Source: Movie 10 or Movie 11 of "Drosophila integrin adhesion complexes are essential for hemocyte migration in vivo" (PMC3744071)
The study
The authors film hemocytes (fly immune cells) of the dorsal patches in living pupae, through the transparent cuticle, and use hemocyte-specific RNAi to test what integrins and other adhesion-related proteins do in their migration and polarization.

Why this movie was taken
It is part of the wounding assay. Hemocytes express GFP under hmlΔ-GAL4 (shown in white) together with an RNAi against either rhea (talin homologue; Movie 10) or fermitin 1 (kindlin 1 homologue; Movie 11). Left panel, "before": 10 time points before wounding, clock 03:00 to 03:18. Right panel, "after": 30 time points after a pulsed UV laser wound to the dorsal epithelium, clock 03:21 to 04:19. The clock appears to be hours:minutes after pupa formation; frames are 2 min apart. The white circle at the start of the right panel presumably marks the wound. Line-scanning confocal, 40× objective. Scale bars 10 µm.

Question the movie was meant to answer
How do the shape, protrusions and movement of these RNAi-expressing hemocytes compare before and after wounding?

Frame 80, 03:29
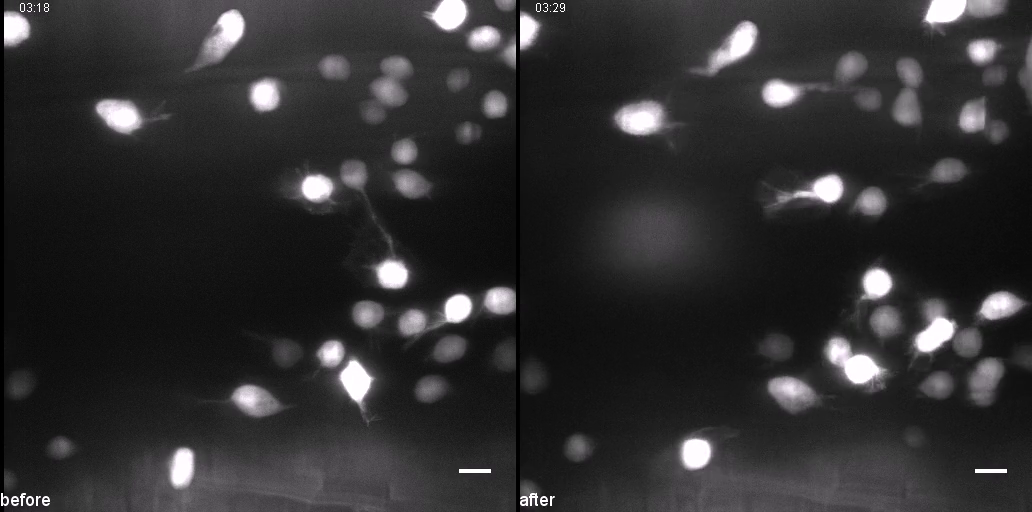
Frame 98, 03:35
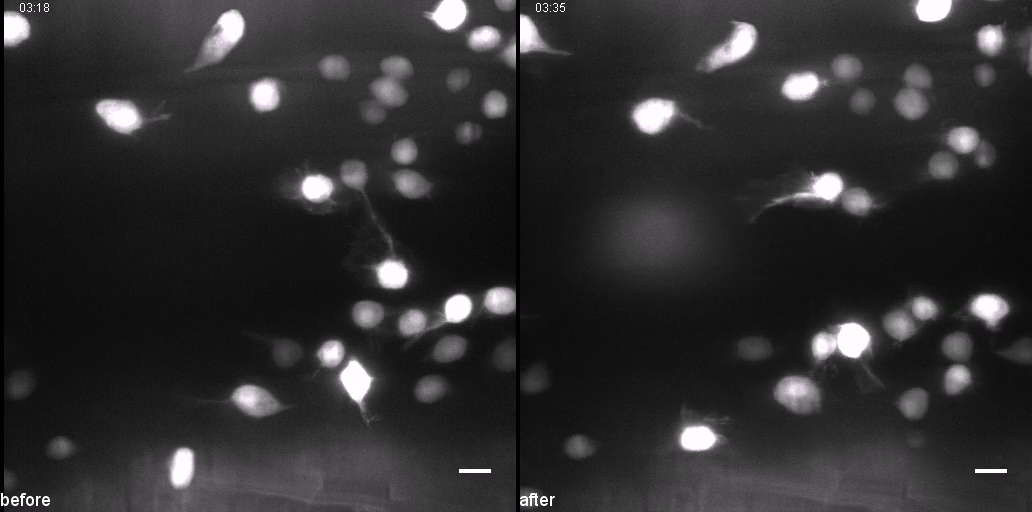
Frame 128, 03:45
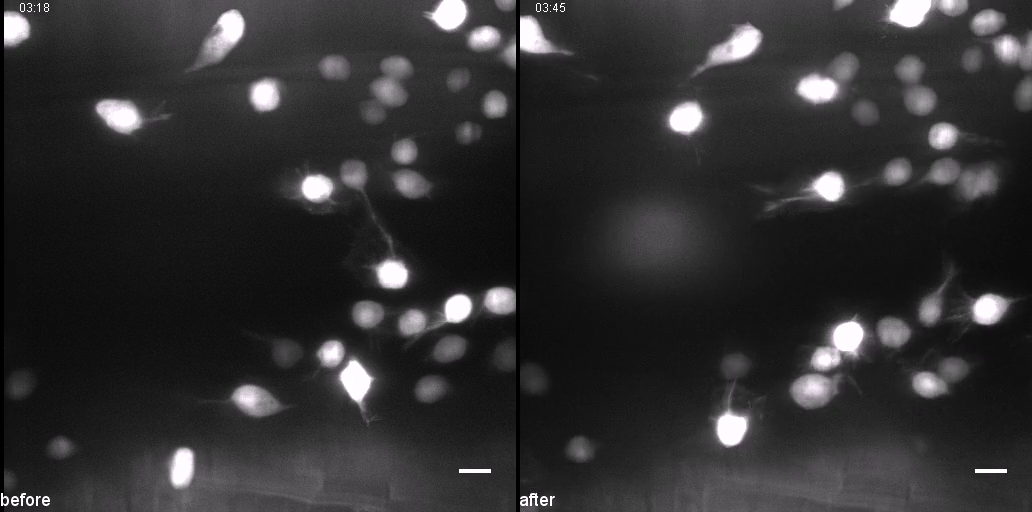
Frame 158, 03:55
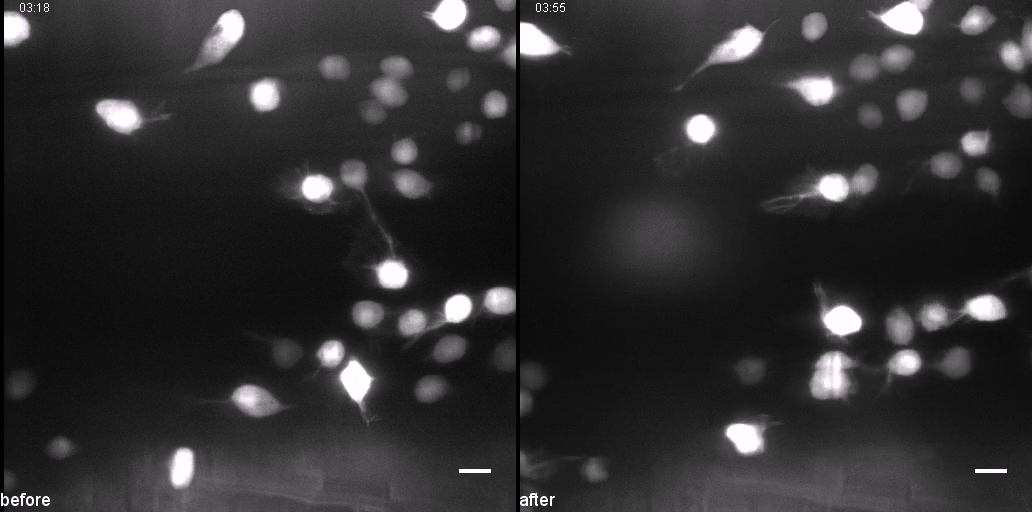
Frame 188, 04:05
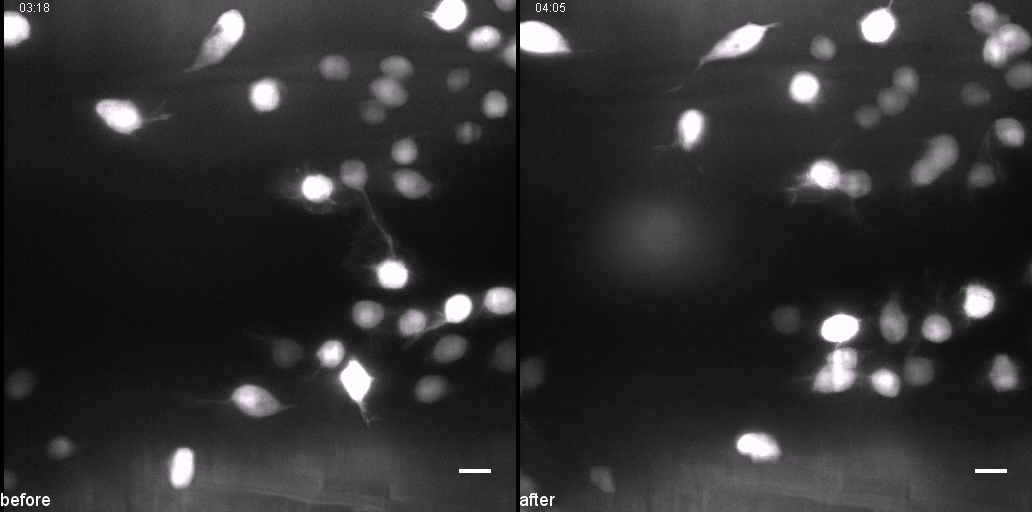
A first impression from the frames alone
One peripheral hemocyte seems to make a slow, persistent, wound-ward migration that the notes missed. Seen: a very bright cell at the top edge moves in small steps in nearly one direction from about 03:29 to 04:13. I estimate a little over 20 µm of travel, mostly along the edge toward the wound side, so it ends closer to the wound although still far away. The large teardrop cell and the bright cell at the other end of the same edge shift little, which argues against whole-field drift. Inference: this RNAi cell can sustain directed migration, so the defect may lie in only some cells, or distant cells may respond differently from near ones. Caveats: the cell is partly clipped by the frame edge, its identity rests on brightness and continuity, and it may already have crept this way before wounding.

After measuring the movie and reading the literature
An edge immune cell creeps toward the wound
In one fly pupa whose immune cells are depleted of an integrin-activating protein, a very bright cell about 120 µm from a laser wound crept about 35 µm in one hour and ended roughly 30 µm nearer, but whether the wound caused this is untested, and similar journeys are seen in the paper's other movies.

Whether the wound caused this movement is untested: it would need the same measurement around a sham point in unwounded RNAi pupae, and more animals. What follows concerns one cell in one pupa.

The reader's observation is correct. One saturated hemocyte is followed through 30 of 30 time points after wounding, with no step above 3.6 µm. It travels 34.8 µm net along a 50.2 µm path and ends 31.6 µm nearer the wound, heading 21° off the direct line. In the reader's window the net is 25 µm. Drift is at most 1.7 µm, the other way. The cell is clipped until about 03:47, but the unclipped half alone gains 12 µm.

Before wounding it moved at nearly the same speed (0.78 against 0.87 µm/min) but gained only 0.4 µm in 18 minutes; every 18-minute window afterwards gains at least 6.3 µm. Persistence changed, not speed. Yet the turn to the wound side began just before the wound.

Is it a special cell? It is one of 2 of 24 long tracks in this movie with over 15 µm of approach; the other crosses about 44 µm from the right edge. Tracks gaining over 20 µm occur in control (5 of 18), mys RNAi (5 of 29) and the sister RNAi movie (at least 7 of 21), with one checked by eye in each of the last two. Unwounded RNAi pupae also contain long excursions in the authors' own tracks, though some jump abruptly.

A shared wound response is not established in this movie. Only 15 of 24 tracks end nearer, the median gain is 3.2 µm, and pooled wound-ward velocity (0.012 µm/min before, 0.124 after) has overlapping intervals; only the control movie separates clearly. Far cells approach faster than near ones in 2 of 4 movies and not in the other two.

My reading is residual migration with some wound bias (50%); persistent dispersal from a patch lying on one side of the wound is close behind (35%), and the sister movie shows such a bias before any wound. Weak knockdown is possible and cannot be seen from GFP.

The paper states that RNAi leaves some migration (for mys), that few rhea cells reach the wound, and that polarization persists (Fig. 3B and 3C). A review repeats this. The paper does not describe this cell and counted only cells touching the wound. What remains new is one track, and the suggestion that displacement toward the wound be measured against a sham.

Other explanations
1. Random persistent motility or dispersal out of a patch that lies on one side of the wound, about 35%. For: the turn starts before the wound; the sister movie has a wound-ward mean of 0.187 µm/min (0.08 to 0.29) before any wound; in unwounded pupae the authors' own overlaid tracks include a rhea #33913 cell moving about 20 µm in 28 min in small steps and two rhea #32999 cells moving about 40 to 50 µm, mostly in abrupt jumps that may be bursts or linking errors, and long fermitin 1 tracks, seen by eye only. Against: 0.4 µm approach in 18 min before, and 21 of 21 windows after approach by at least 6.3 µm. Not separated from the best explanation by any test here.
2. A poorly depleted or unusually motile cell subset, about 10%. For: 2 of 24 tracks carry most of the strong approach in this movie. Against: brightness does not report RNAi strength; two other bright upper cells move only about 8 to 9 µm net. Untested.
3. Distant cells respond differently from near ones, about 5%. For: after wounding, cells beyond 95 µm approach faster than nearer ones in 2 of 4 movies (main 0.245 v 0.060; sister 0.344 v 0.209 µm/min). Against: no difference in the other 2 of 4 (control 0.180 v 0.184; mys 0.161 v 0.151); in the main movie the far-cell interval before (-0.21 to 0.23) overlaps that after (0.14 to 0.35); distance is confounded with position in the patch.
4. Drift, identity swap or splice: under 1%, rejected by checks.

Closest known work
Nearest: PMC3744071 (source, opened): same cells and assay; slowed but residual migration, intact polarization. What is left as new is only one track: wound-ward displacement of a cell that never reaches the wound, which their count omits.
PMC4194352 (review, opened): loss of mys, rhea or fermitin 1 impairs migration but not repolarization toward wounds. Population level, no distant single cells.
PMC10560556 (opened): tau-marked pupal hemocytes switch from random to directed migration toward laser wounds. No integrin knockdown.
PMC3863427 (opened): ecdysone switches on hemocyte motility and raises rhea expression. Ex vivo, no wound or knockdown.
PMC6101747 (not opened, abstract): long-term tracking of inflammatory cells in pupae.

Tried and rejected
Whole-field drift (rejected, 1.7 µm the other way). Identity swap and repeated or spliced frames (rejected). Edge clipping as the source of motion (rejected for x and for the unclipped half; y in the first half stays biased). Uniqueness of the cell (rejected). A distance rule (present in 2 of 4 movies, absent in 2 of 4, so not established). A movie-wide wound-ward shift (not established here: 15 of 24 tracks, overlapping intervals). The tracker recovers the target independently (25.9 µm approach from a later start) and finds movers in the control, but swaps dim crowded cells. Not run: sham-wound analysis in unwounded RNAi pupae; replicate pupae.

